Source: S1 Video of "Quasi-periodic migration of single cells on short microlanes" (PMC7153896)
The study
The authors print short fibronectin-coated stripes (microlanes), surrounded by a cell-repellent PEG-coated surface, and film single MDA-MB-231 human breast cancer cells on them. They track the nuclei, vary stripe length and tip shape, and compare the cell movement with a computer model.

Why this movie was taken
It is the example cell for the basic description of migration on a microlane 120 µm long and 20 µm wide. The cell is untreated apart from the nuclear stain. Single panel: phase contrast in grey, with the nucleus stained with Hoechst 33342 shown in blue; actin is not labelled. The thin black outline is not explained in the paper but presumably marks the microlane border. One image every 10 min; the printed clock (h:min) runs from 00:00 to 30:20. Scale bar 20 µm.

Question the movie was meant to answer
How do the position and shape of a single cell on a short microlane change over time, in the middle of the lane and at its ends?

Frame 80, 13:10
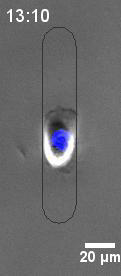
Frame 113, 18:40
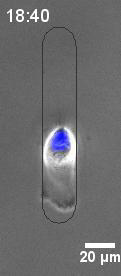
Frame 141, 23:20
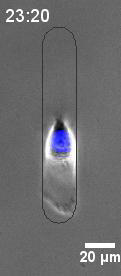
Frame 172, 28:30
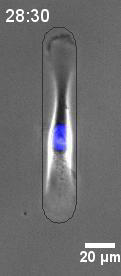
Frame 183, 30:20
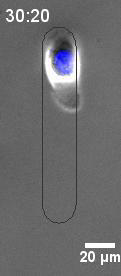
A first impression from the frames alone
A very fine strand seems to remain along the lane after the largest tail recoil. Seen: at 26:50, after the roughly 65 µm recoil in the notes, a faint straight line runs from the rounded cell some tens of micrometres toward the far end; the close-up also shows it entering the cell's rear. It is faint and near the resolution limit. The notes attribute the recoil to adhesion failure. Inference: if the line is a retraction fibre, some adhesions near the far end held while most membrane and cytoplasm withdrew, so recoil here was partly cytoplasmic draining into the body. Such a fibre could leave membrane or matrix on the track, and the next outbound front reaches that end again.

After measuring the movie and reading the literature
Thin strand briefly left after cell tail snapped
Once in this movie, when the crawling cancer cell's longest tail snapped back, one very thin thread lay along the emptied lane in two pictures 10 minutes apart, as an ordinary retraction fibre would, and its outer half could no longer be seen before the cell grew back that way.

This is one event, in two frames, in one cell. The strand is real; what it is made of cannot be tested here, because nothing labels membrane, actin or adhesions.

At 26:40 the cell spans most of its lane with a dark, tapering tail on the midline. Ten minutes later the tail is gone and the body's rear edge is about 62 µm away (52 µm by a cruder edge measure). In that frame a thin dark line runs from the rear of the cell up the midline for about 44-47 µm, and it is there again at 27:00, which the first reader did not note. Against the 48 frames in which the same stretch of lane is empty, these two give the strongest thin-line scores, -6.4 and -4.7, with a median of -1.4. Planted lines of depth 4 were recovered in 42 of 43 empty frames. One caution: over a shorter window a drifting rod in an earlier frame scores as strongly.

The line lies within one or two pixels of the former tail axis, runs to the cell and is straight in both frames. By 27:10 its outer half is at background level; whether the inner half remains cannot be told. An ordinary retraction fibre, a thin tether left by a recoiling rear while some contact still holds, fits best. That is an inference from shape, place and timing.

The first reader's further claims are weaker. The line visibly ends 15-18 µm before the last tail tip and nearly 30 µm before the lane end, so retained adhesions near the far end are not shown. Draining of cytoplasm is untested. The new protrusion starts to the right of the line, and the outer half is undetectable before the front arrives, so guidance by the visible fibre is not supported; unseen deposits remain possible.

Counts speak against a general rule. The next three largest recoils in this movie leave nothing above the limit, nor do five in the longer-lane movie. A weak line in frame 142 sits at the edge of the null and is not counted. The other movies cannot decide.

In the text searched and the figures opened the paper describes a retracting tail but no strand. Retraction fibres behind migrating cells and their breakage are well known, and footprints on patterned lanes have been studied by other means. Nothing new is left beyond one more example.

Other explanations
1. Debris or a rod drifting in the medium, about 6%. For: such rods are common (frames 14-16, 59-61), and one scores -6.04 in the short inner window. Against: longer than any rod seen, on the tail axis, running to the rear, held for two frames.
2. Trail of cell material or matrix already detached from the body, about 7%. For: the junction lies in the dark phase fringe, so attachment is not resolved. Against: its outer half vanishes within 20 min.
3. Compression, subtraction or display artefact, about 1%. Against: present in raw pixels in two frames and outside all nulls in the long and outer windows.
4. Scratch or pattern mark, about 1%. Against: absent on most earlier empty-lane frames; the weak frame-142 line is the one point for it.

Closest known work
Nearest opened: PMC11473597 (migrasome review, passages). Same: elongated membrane tethers extend from the rear of migrating cells, and can break into retractosomes. Differs: not an unlabelled single event on a lane. Left as new: nothing beyond one more example, in phase contrast after one large recoil.
PMC8257581 (passages opened): cells on 1D and 2D patterns leave long-lived footprints that steer later movement. Same: a lane that is revisited. Differs: shown by conditioned substrates and traction; no visible fibre here is shown to steer anything.
PMC11062138 (review of mesenchymal migration on 1D micropatterns; not opened, abstract seen): same kind of assay; not checked for fibres.
PMC7614879 (not opened, abstract opening seen): retraction fibres as memory of interphase shape in mitosis; different cell state.

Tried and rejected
Frame 142, after a ~20 µm recoil: weak line on column 60-61, -2.86 against a null extreme of -2.73, partly beyond the previous tail tip; not counted.
High scores at frames 54, 59 and 180 are visible tail, drifting debris or unresolved edge texture.
Other largest S1 rear recoils by thresholded edge, frames 8 (46 µm), 175 (41 µm) and 151 (37 µm): -2.29, -1.73, -2.44, no strand above the limit; a fibre shallower than about 4 grey levels would be missed. In the short inner window frame 175 scores -3.5, close to the body and no stronger than frame 142.
First S3 scan used the wrong rows and gave no null; repeated in a check: 101 null windows, median -1.20, extreme -3.18; recoil frames 58, 166, 199, 223 and 250 and the frames after score -0.92 to -2.00. Injected depth 3 mostly missed, depth 5 always beyond the null. S3's automatic recoil list contains false events, so the five were picked by eye from a check.
S2's fastest end changes are spread-cell shape changes, not recoils leaving an empty lane.

